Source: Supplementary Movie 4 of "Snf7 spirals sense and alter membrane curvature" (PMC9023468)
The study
The authors use high-speed atomic force microscopy (HS-AFM) to film purified budding yeast Snf7, the main ESCRT-III protein, assembling on artificial lipid bilayers. They vary the shape and stiffness of the support under the bilayer and the crowding of the protein, and ask how Snf7 assemblies and membrane shape affect each other.

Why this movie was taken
It is a close-up time-lapse of one Snf7 spiral centred on the top of a rounded bump of a nanopatterned rigid support (bumps about 150 nm apart) covered with a DOPC/DOPS (6:4) bilayer. Snf7 had been added at about 3 µM; there are no cells and no fluorescence. Grey level reports surface height, brighter being higher. Two panels show the same area: left, apparently the raw topography including the bump; right, the image after a fitted 2D Gaussian (the bump shape) was subtracted so that the protein filaments are easier to see. The panels are not labelled; this reading comes from the text. The printed clock runs from 0 to 288 s, about 2 s per frame. Scale bar 100 nm.

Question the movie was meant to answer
How does the arrangement of the filament turns in this spiral behave over time, and does any part of it change?

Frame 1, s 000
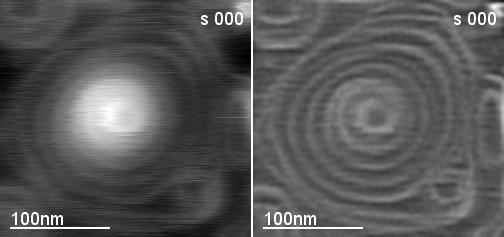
Snf7 is the main filament-forming subunit of yeast ESCRT-III, the machinery that remodels and cuts membranes from the inside of their necks. In other work, Snf7 monomers open on negatively charged lipid, here supplied by DOPS, and polymerise into flexible filaments that wind into flat spirals. Each filament has a preferred curvature, so inner turns are thought to be bent too tightly and outer turns too little, storing elastic energy like a watch spring. In cells the ATPase Vps4 would turn the subunits over. It is not listed here, so any change should come from polymerisation, sliding or rearrangement of the filaments themselves. The rigid bump adds a curved surface, and the movie asks whether the turns stay put on it.

The spiral is already mature: a small ring, roughly 30–40 nm across with an open centre, sits at the summit, and about half a dozen turns surround it down the flanks. Spacing is uneven, with a wider gap outside the inner ring. The middle turns are nearly circular, whereas the outermost flatten and bend into a corner, enclosing a small separate ring. Neighbouring assemblies press close, so crowding probably shapes that rim. One frame cannot show whether the turns form one continuous filament.

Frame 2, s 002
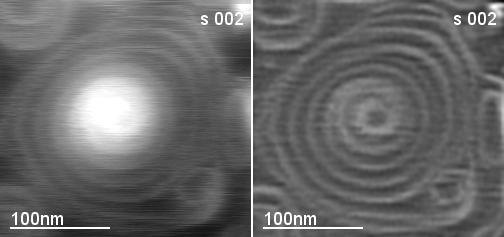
The Snf7 spiral holds its arrangement over these two seconds. The small ring stays at the summit with its centre open, the surrounding turns keep their number and spacing, and the cornered outer turns still enclose the small separate ring. The filaments are therefore not sliding or winding fast enough to shift by a visible fraction of a turn in one scan, which fits turns held by lipid binding and probably by contacts with their neighbours. A still pattern does not rule out stored elastic stress or subunits exchanging in place, since neither would necessarily move a filament.

The turn just outside the inner ring looks slightly less crisp, but no more than scan noise would explain. The whole surface reads higher in the raw topography, summit and surroundings alike, so this is a shift in height offset or display scaling rather than membrane bulging or added Snf7.

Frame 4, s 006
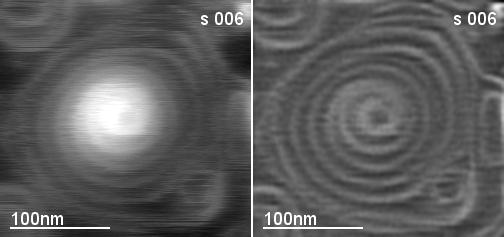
The Snf7 spiral still holds its arrangement. Over these four seconds the middle turns keep their number and spacing, and the cornered outer turns stay against the same neighbours, with the small separate ring still inside the corner. No turn is added, lost or displaced by a visible fraction of the spacing, so the assembled filaments are probably held by lipid binding and packing.

The innermost filament is the one place to watch. Its outline looks less like a closed ring and more like a hook running toward the next turn. This could be a flexible inner end shifting, but one noisy scan cannot separate that from a ring imaged incompletely.

The raw topography now shows a shallow dip at the ring's centre, so the hollow is not created by the bump subtraction. The dip lies slightly to one side of the brightest part of the bump, so the ring may sit just off the peak rather than exactly on it as I described.

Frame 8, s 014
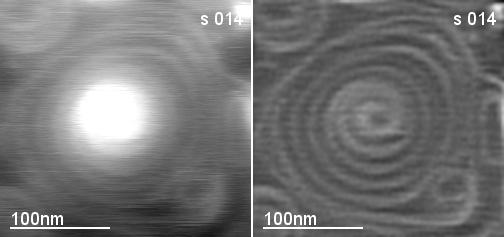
The Snf7 spiral still holds its middle turns in place. Over eight more seconds they keep their number, spacing and near-circular course, and the outer turns keep their flattened sides and corner. No turn has slid or been added, so these filaments are probably locked by lipid binding and by the turns on either side.

The innermost filament remains the least settled part. Its hollow changes outline from scan to scan, ending wider and flatter, while a dark gap on one side repeatedly separates it from the next turn. That recurrence makes a loose or open inner end more plausible than a single bad scan, but I see no steady winding or growth.

The small ring trapped in the corner now looks rounder and less crossed by strands. It could be relaxing within its pocket, though the change is close to the noise. The brighter summit reflects another height-offset shift, which saturates it and hides the central dip.

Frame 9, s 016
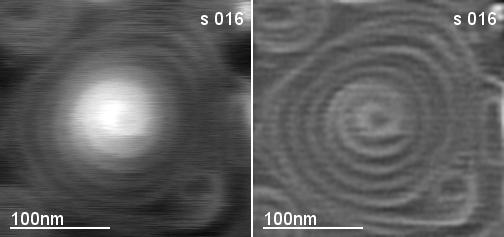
The Snf7 spiral keeps its middle and outer turns where they were, with the same number, spacing and cornered rim, so still nothing suggests sliding or added turns after 16 seconds.

The innermost filament again differs from the scan before. It now reads as a rounder, more nearly closed ring around a small central hollow, rather than the wider, flatter outline of two seconds ago. It has not opened or wound further in any one direction, so this is best read as fluctuation of a lightly held inner filament, or as noise on a feature only a few filament widths across. The gap on one side persists, and the raw topography, with its summit no longer saturated, shows a matching drop there. That makes the gap a real space between filaments rather than a product of the bump subtraction.

The small ring in the corner looks less round again, so the relaxation I suggested was probably only scan-to-scan variation.

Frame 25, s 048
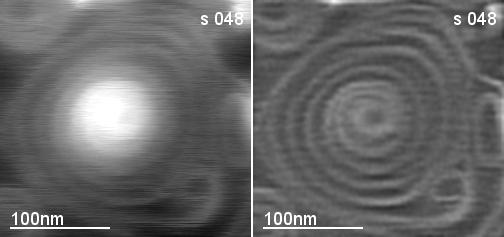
The Snf7 spiral keeps its middle turns in place through 48 s, with the same number, spacing and near-circular course, so the filaments show no net sliding or winding even over this longer interval.

Change stays confined to the two ends of the assembly. At the summit, the inner ring stood out most clearly partway through. By the end, the dark gap beside it is shallower and the innermost turns look more evenly packed. A loose inner filament settling toward the next turn could do this, but the raw summit is saturated again, so the height there cannot confirm it.

At the rim, the small corner ring changes from crossed to elongated to rounder, and a strand now appears to run from an outer turn over its top. The enclosing corner also looks softer than at 16 s. Filaments in this pocket probably have more freedom to bend because fewer turns confine them; I cannot tell whether the strand is a true connection.

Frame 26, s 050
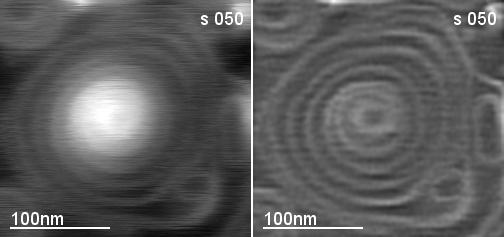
The Snf7 spiral again holds its middle turns over these two seconds, with no visible sliding, winding or added turn. The overall drop in raw height, summit and surroundings together, is another offset shift rather than flattening of the membrane or loss of protein.

The innermost filament still surrounds a small open hollow, and a dark arc sets it slightly apart from the next turn. This weakens my suggestion that it was settling against that turn: the spacing seems to vary from scan to scan without a lasting direction, as expected for a lightly constrained inner end or for noise at this scale.

At the rim, the small corner ring remains trapped, and the strand over its top is visible in a second scan. A real filament there is therefore more likely, although its connection to the outer turn is unresolved. The elongated neighbouring ring beside the rim is outlined more completely, but clearer imaging would explain that without any new assembly.

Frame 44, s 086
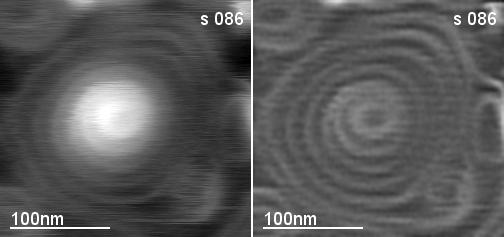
The Snf7 spiral keeps its middle turns in place for another 36 s, with no turn added, lost or visibly displaced. Had the spiral been winding or unwinding steadily, even slowly, the shift should have begun to accumulate by now. Lateral packing and lipid binding therefore probably hold these turns in a long-lived trapped state, although subunits could still exchange in place.

At the summit, the innermost filament continues to vary without direction: its hollow stays open and ends as a fairly complete small ring, set apart from the next turn by a dark arc on the same side as before. A loosely held inner end remains plausible, but it is not growing inward.

In the rim pocket, the small corner ring was triangular, became rounder, and is now barely resolved. The outer turns have lost contrast too, so this is probably weaker tip tracking rather than disassembly. A darker gap now separates the rim junction from the elongated neighbouring ring, possibly a small shift in their contact.

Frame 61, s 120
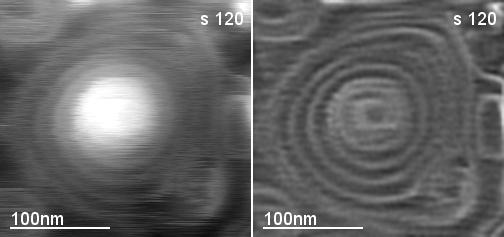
The Snf7 spiral rearranges at its centre and on one flank between about 88 and 98 s. At the summit, the wide gap beside the innermost ring fills on the side toward the rim pocket and opens on the opposite side, and the hollow moves a few nanometres the same way. The new arrangement then lasts to 120 s, while the filament's outline still varies from a hook to a boxy curl. The inner end has therefore probably swung or rewound to a new position; a change in tip response would not easily move the hollow, but added polymer cannot be traced.

On the flank facing the junction with the elongated neighbour, the fourth turn out shifts inward from about 82 to 76 nm from the centre within roughly ten seconds. For a few scans it is resolved as two weak strands, one near 75 and one near 85 nm. The turn inside it stays at about 55 nm and the turns on the opposite flank barely move, so this is a local sliding or repacking, not drift of the whole spiral. The middle turns are thus not uniformly locked.

In the rim pocket, the small assembly reappears, so it had not disassembled. For several scans it resembles nested curls with an open end, so it may be a tiny spiral, and it ends streaked.

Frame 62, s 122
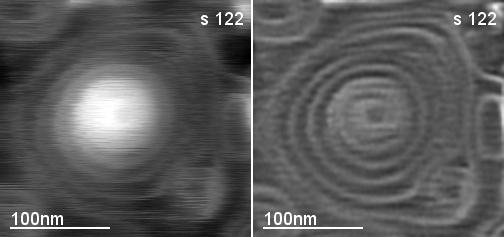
The Snf7 spiral does not visibly rearrange over these two seconds. The middle turns keep their number, spacing and course around the bump, the fourth turn on the neighbour-facing flank stays in its inner position, and the cornered rim stays against the same neighbours. The shift on that flank has therefore settled for now instead of continuing as steady sliding.

The innermost filament keeps the boxy outline it had at 120 s, still around a small hollow. With the raw summit less saturated, a shallow off-peak dip reappears, so the centre of the spiral remains open and has not been filled by inward growth. The lower raw height across both summit and surroundings is another offset shift, not membrane flattening.

In the rim pocket, the small assembly is still streaked, but its outline is a little easier to follow. It has therefore stayed in place; filaments moving within the pocket faster than the scan remain possible, but one slightly clearer scan cannot separate that from local noise.

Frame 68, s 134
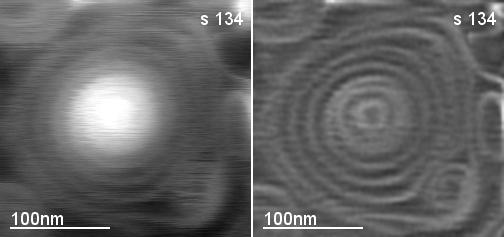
The Snf7 spiral's innermost filament curls into a smaller, nearly closed ring. It goes from the boxy outline of 122 s, through a partly open hook near 130 s, to a rounded ring at 134 s. On the side toward the elongated neighbour, where one broad filament bordered the hollow before, an inner wall now stands about 13 nm from the centre, with a dark band between it and the next turn at about 29 nm. The hollow narrows but stays open. Either the inner end has curled back on itself, or it has lengthened by part of a turn; the scans do not trace its length. The raw dip is distinct at 124 s, but the summit is saturated again by the end.

The middle turns keep their number and course, with the fourth turn on the neighbour-facing flank still in its inner position at about 75–78 nm. The gap outside the inner turns looks shallower on one flank, but contrast has dropped there, so this does not show filaments sliding.

In the rim pocket, the small assembly alternates between streaked and resolved, ending as a loop with a possible strand inside. It has therefore persisted and may be a tiny spiral. The streaking comes and goes within seconds, which would suit intermittent motion but equally unstable tip contact.

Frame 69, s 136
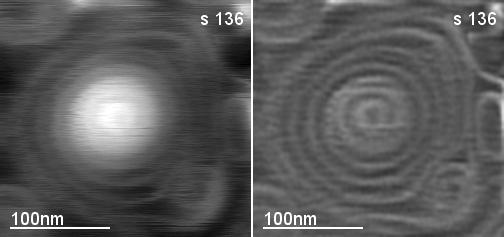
The Snf7 spiral keeps its middle turns and cornered rim in place over these two seconds. The fourth turn on the neighbour-facing flank is still mainly at about 75 nm from the centre, although a faint second strand shows outside it near 84 nm, so that flank may hold more than one possible packing. The lower raw height across summit and surroundings together is another offset shift, not membrane flattening or protein loss.

The innermost filament has already lost the cleanest version of its nearly closed outline. It still surrounds a small open hollow, but its lower side now ends in a straight, thin line reaching toward the next turn. A loose inner end displaced while the tip was passing could look like this. However, the line lies exactly along the scan direction and has a match in the raw topography, so a brief tip disturbance is at least as likely, and one scan does not show that the ring has opened.

In the rim pocket, the small assembly persists as a loop with a possible strand inside for a second scan, which modestly favours a tiny spiral over a simple ring.

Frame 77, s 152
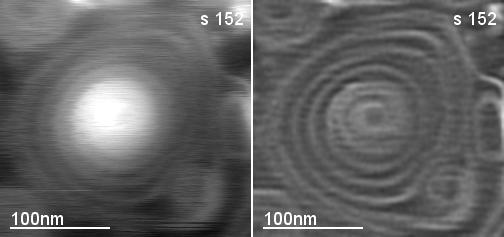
The Snf7 turn that had shifted inward now moves back. On the flank facing the elongated neighbour, the fourth turn returns from about 75 to 83–84 nm from the centre by 138–140 s and stays there to 152 s, with a faint strand inside it again near 67 nm. The turn inside, at about 55 nm, does not move. The flank therefore seems to have at least two packings that the filament can switch between in seconds, probably because lateral contacts hold it in either. The turns on the other flanks keep their number and course, so the switch is local.

The innermost filament drops the straight line seen at 136 s within several seconds, then alternates between a hook open on one side (142 and 150 s) and a rounder outline (144–146 and 152 s). The gap beside it stays on the side away from the rim pocket. A loosely held inner end flexing around its newer position fits this, though noise on so small a feature could mimic part of it.

In the rim pocket, the small assembly is now clearer over several scans, as a rounded outline with a curl or spot inside. This strengthens the tiny-spiral reading, with its growth probably limited by the enclosing turns. Beside it, the strand at the rim junction ends more curved over the elongated neighbour, possibly filament bending, but that needs to persist.

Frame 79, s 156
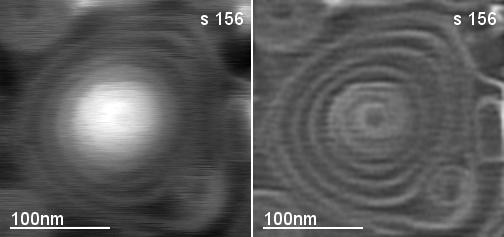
The Snf7 spiral keeps its middle turns in place over these four seconds, with the same number, spacing and cornered rim. The fourth turn on the neighbour-facing flank remains in its outer position, so the packing it returned to at 138–140 s is holding. The raw summit is less saturated because of another offset shift, not because the membrane flattened.

The innermost filament keeps a rounded to slightly boxy outline around its open hollow through all three scans, without the hook seen at 150 s. This is a brief pause in its variation rather than a closure, and nothing has grown inward. A turn farther out looks flattened on one side, but that edge follows the scan direction and also appears in the raw topography, so tip response explains it as well as filament bending.

In the rim pocket, the small assembly keeps its rounded outline with material inside, which still favours a tiny spiral. The strand at the rim junction is straighter again, so the bending I suggested at 152 s did not persist: it was either a reversible flex or scan variation.

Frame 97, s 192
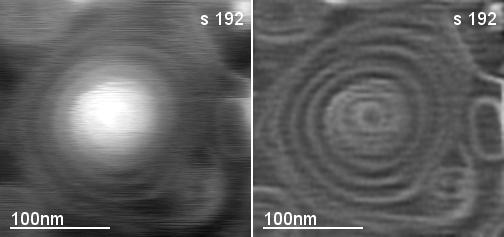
A turn of the Snf7 spiral slides inward on the flank facing the elongated neighbour. The fourth turn holds near 82 nm from the centre until about 168 s, then moves to about 79 nm by 180 s and 76–77 nm by 192 s, roughly 0.2 nm per second. The next turn out follows by several nanometres, whereas the turn inside stays at about 55 nm. The wide gap between the third and fourth turns therefore closes toward the usual spacing, as expected if loosely packed filaments repack against their neighbours. This is unlike the abrupt shift near 90 s, and it is not scan drift, because the other flanks stay in register.

The innermost filament goes on varying: nearly closed at 162 s, more open on one side at 168 and 180 s, and a compact ring around an open hollow by 186–192 s. The hollow is now smaller than in the first two minutes, so the inner end may be settling into a tighter curl.

In the rim pocket, a strand slants from the outer turns over the small assembly from about 168 s, beside a roughly triangular gap that deepens to 192 s, with a matching low spot in the raw topography. The small assembly, rounded at 156 s, now looks smaller and flatter. The outer filaments have probably drawn inward and away from the pocket, without clear addition or loss of Snf7.

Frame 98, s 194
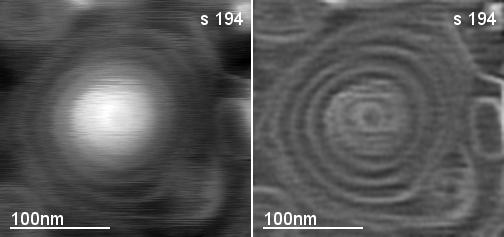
The Snf7 spiral does not visibly rearrange over these two seconds. The middle turns keep their number, spacing and course around the bump, as expected when the inward slide on the neighbour-facing flank is too slow to show between two scans. The lower raw height across summit and surroundings together is another offset shift, not membrane flattening.

The innermost filament remains a compact ring around its open hollow, much as at 192 s. This is another brief pause in its variation, with no sign of inward growth.

In the rim pocket, the triangular gap between the slanting strand, the rim and the small assembly remains nearly as deep as at 192 s, and still has a low spot in the raw topography. The slanting strand is still present, although the small assembly is blurred. The gap has therefore survived another scan, which supports a real repacking of the outer filaments around the pocket rather than a brief loss of tip contact.

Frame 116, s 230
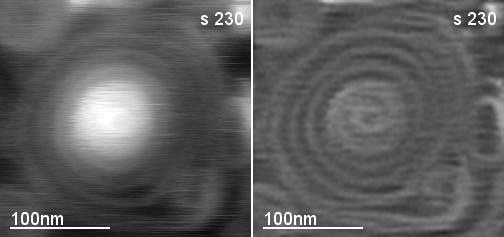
The Snf7 fourth turn completes its inward move on the flank facing the elongated neighbour, reaching about 74 nm from the centre by 208–216 s and staying there to 230 s. It now lies about 19 nm outside the third turn, compared with about 27 nm at the start, so this flank has become more evenly packed.

The small assembly in the rim pocket opens as the outer turns draw away. It is nested and flattened at 194–200 s, gains a low centre by about 206 s, and is a rounder, wider ring at 210–222 s. The ring is still visible in the raw topography at 224 s, then blurs by 230 s as contrast falls. More room in the pocket probably let a confined filament relax outward, without clear gain or loss of Snf7. The triangular gap above it becomes shallow near 204 s but is distinct again by 228–230 s, and the slanting strand persists. The repacking seen at 192 s has therefore lasted, while the open centre weakens the tiny-spiral reading.

The innermost filament varies between hook and ring outlines and is a poorly resolved curl at 230 s, around a hollow about half its early area.

The strand linking the rim to the elongated neighbour loses its straight, sloping course after about 224 s and is faint at 230 s. Contrast has dropped there too, so I would not call it broken.

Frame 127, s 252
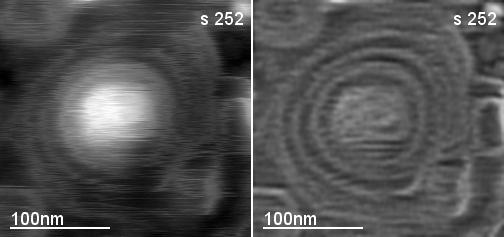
The contact between the Snf7 spiral and the elongated neighbour is rearranged. Through about 222 s a straight strand sloped from a cusp in the rim to the neighbour. As it becomes visible again after 232 s it meets the rim about 6–7 nm farther along, arches flatly over the neighbour, and the rim beside it is smooth and convex. The altered form is still there at 252 s. The strand has therefore probably slid along the rim or let go and made a new contact, with the rim relaxing outward; full detachment is not resolved.

The small assembly in the rim pocket becomes a clear ring with a low centre by 238–240 s, still ring-shaped at 244 s and visible in the raw topography, then looks streaked at 248–252 s. The return of the same open ring fits a filament trapped in the pocket, rather than one assembling anew. Its later loss of shape is less secure because streaks also cross the summit and rim.

Most middle turns keep their course, and the fourth turn stays in its inner position on the neighbour-facing flank. On the flank below the summit, however, the outer middle turn lies some 6 nm nearer the centre by 250–252 s. Filament displacement is possible, but the streaks make a scan effect equally likely.

The innermost filament is compact and nearly closed at 238–240 s, then can no longer be followed.

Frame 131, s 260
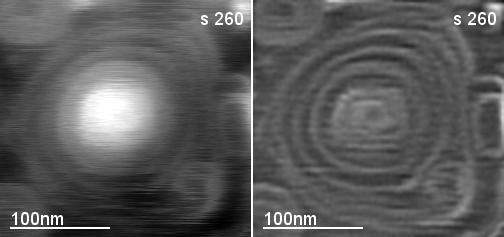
The innermost Snf7 filament was not lost when it could no longer be followed at 252 s. It returns as a small ring with a low centre at 256 s and stays visible through 260 s, nested inside a boxier turn. Such quick recovery in place points to a tip-response lapse rather than disassembly and regrowth. The ring looks tighter than at the start, as a flexing inner end could produce, but the summit is still streaked and saturated in the raw topography, so I would not call this inward growth.

The rim pocket recovers too. Its small assembly reappears as a loop by 256 s, and at 260 s the raw topography shows a rounded ring with a low centre although the subtracted view is streaked. Much of its flattening at 248–252 s was therefore probably poor tracking.

The turns above and beside the summit keep their course. Below it, the outer middle turn still lies some 7–8 nm nearer the centre than at 246 s, and beside the pocket it runs on as a straight strand toward the neighbour-facing flank. Nearby assemblies did not shift with it, so the filaments may really have drawn inward here, although streaks along the scan direction still blur this flank.

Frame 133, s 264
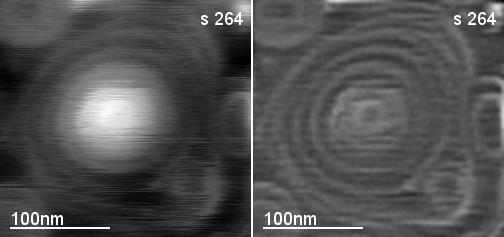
The innermost Snf7 filament stays a small ring with a low centre through 260, 262 and 264 s, nested inside the boxier turn. Its compact form has now been recognisable since 256 s. A flexible inner end resting in a tighter curl would explain this, but scan-direction streaks still cross the summit. Even with less saturation at 264 s, the raw topography shows no distinct dip to confirm the ring's size. The flat upper edge of the boxy turn also follows the scan direction, so it is weak evidence for real filament bending.

Most middle turns keep their course and fade on one flank without moving. Below the summit, the outer middle turn is now doubled, with signal both at its original radius and about 7 nm inside it. Filaments caught between two packings could give this, but so could a tip that shifts between scan lines.

In the rim pocket, the small assembly stays in place, but its outline is streaked and the ring seen in the raw topography at 260 s is indistinct by 264 s. This shows persistence rather than a new shape change.

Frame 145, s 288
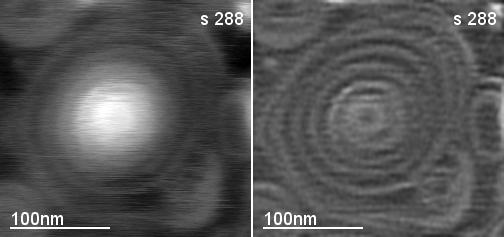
The innermost Snf7 filament stays compact, with a small low centre clear from 268 to 284 s and blurred but still present at 288 s. A faint central dip in the raw topography at 284 s supports it. The hollow has about half the area it had in the first minutes, so the inner end has probably curled more tightly, as a high preferred curvature would favour, but I cannot trace added polymer. The boxy turn around it is rounder by 272–276 s, so much of its straight edge was probably a scan effect.

Below the summit, the outer middle turn is back at its original radius at 268–278 s, then lies some 7 nm nearer the centre again at 284–288 s, with another strand resolved outside it. The streaks have largely gone by then, so part of this is probably real repacking between two arrangements, as the neighbour-facing flank showed earlier. On that flank the fourth turn ends at 74–76 nm, still in its inner position. The turns are therefore held laterally, but not fixed for good.

In the rim pocket, the small assembly is an open ring at 268–272 s, indistinct at 276 s, then an outline with material inside at 280–284 s and streaked at 288 s. The slanting strand and the rearranged contact with the elongated neighbour are both still present.

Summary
Snf7 polymerises on negatively charged lipid into flexible filaments that wind into spirals. In modelling work, turns forced away from their preferred radius build up tension (PMC6806514). Here the spiral was already mature at 0 s, seated on the bump with packed turns running down its flanks and a cornered rim pressed against neighbours. It kept its overall form to 288 s, but its turns repacked locally and its centre tightened.

On the flank facing the elongated neighbour, the fourth turn out lay about 82 nm from the centre until 86 s, moved to about 76 nm by 92–96 s, returned to 83 nm at 138–140 s, then slid inward again from about 168 s to 74 nm by about 210 s, where it roughly stayed. The third turn remained at about 55 nm throughout. At the summit, the gap beside the inner ring moved from the pocket side to the opposite side at 90–98 s, and the hollow later fell to about half its area. Around the rim pocket, a slanting strand and triangular gap developed, and the small assembly changed from ring to nested form and back to an open ring. The contact with the elongated neighbour was rearranged at about 224–236 s. Without Vps4 listed, sliding, flexing and polymerisation are the likely causes. The movie shows no clear growth, disassembly or membrane reshaping.

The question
The arrangement changes, but only in parts. The third turn and most turns on the flank away from the neighbour stay within a few nanometres. The fourth turn on the neighbour-facing flank shifts inward, back out, and inward again, so the gap inside it shrinks from about 27 to 19 nm and that flank ends more evenly packed. The slide after 168 s runs at roughly 0.2 nm per second, whereas the earlier switches take a few scans. Turns below the summit may make similar shifts of 6–8 nm after 250 s, although streaks weaken the first of these.

The centre also changes in one direction. A ring about 32 nm wide between filament crests, open on one side, becomes one about 25 nm wide, with a second filament between its wall and the third turn on the side toward the neighbour. My earlier notes called the variation directionless, and from scan to scan it was, but the average tightens. Whether the inner end rewound, slid inward or gained polymer is unresolved.

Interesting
1. One turn switches between two positions about 8 nm apart, roughly half the turn spacing. Lateral contacts may offer alternative packings that filaments hop between. Moderate to high confidence in the shift, low in the cause. Tracing the filament's full length during a switch, with and without free Snf7, would separate sliding from added polymer.

2. The centre and the flank first change together, at about 88–98 s. A filament that is continuous from the inner end outward could pass slack along its length. The timing could also be coincidence, or the tip could have disturbed both. Low to moderate confidence. Repeated movies at lower force and with a rotated scan direction would test this.

3. The strand between the rim and the elongated neighbour is present from 0 s, and after 224–236 s it meets the rim 6–7 nm farther along, beside a smoother rim. Adjacent assemblies may share lateral load through contacts that can slide or re-form. Moderate confidence in the change, low in its mechanics. Cutting the strand with the tip would show whether the rim relaxes.

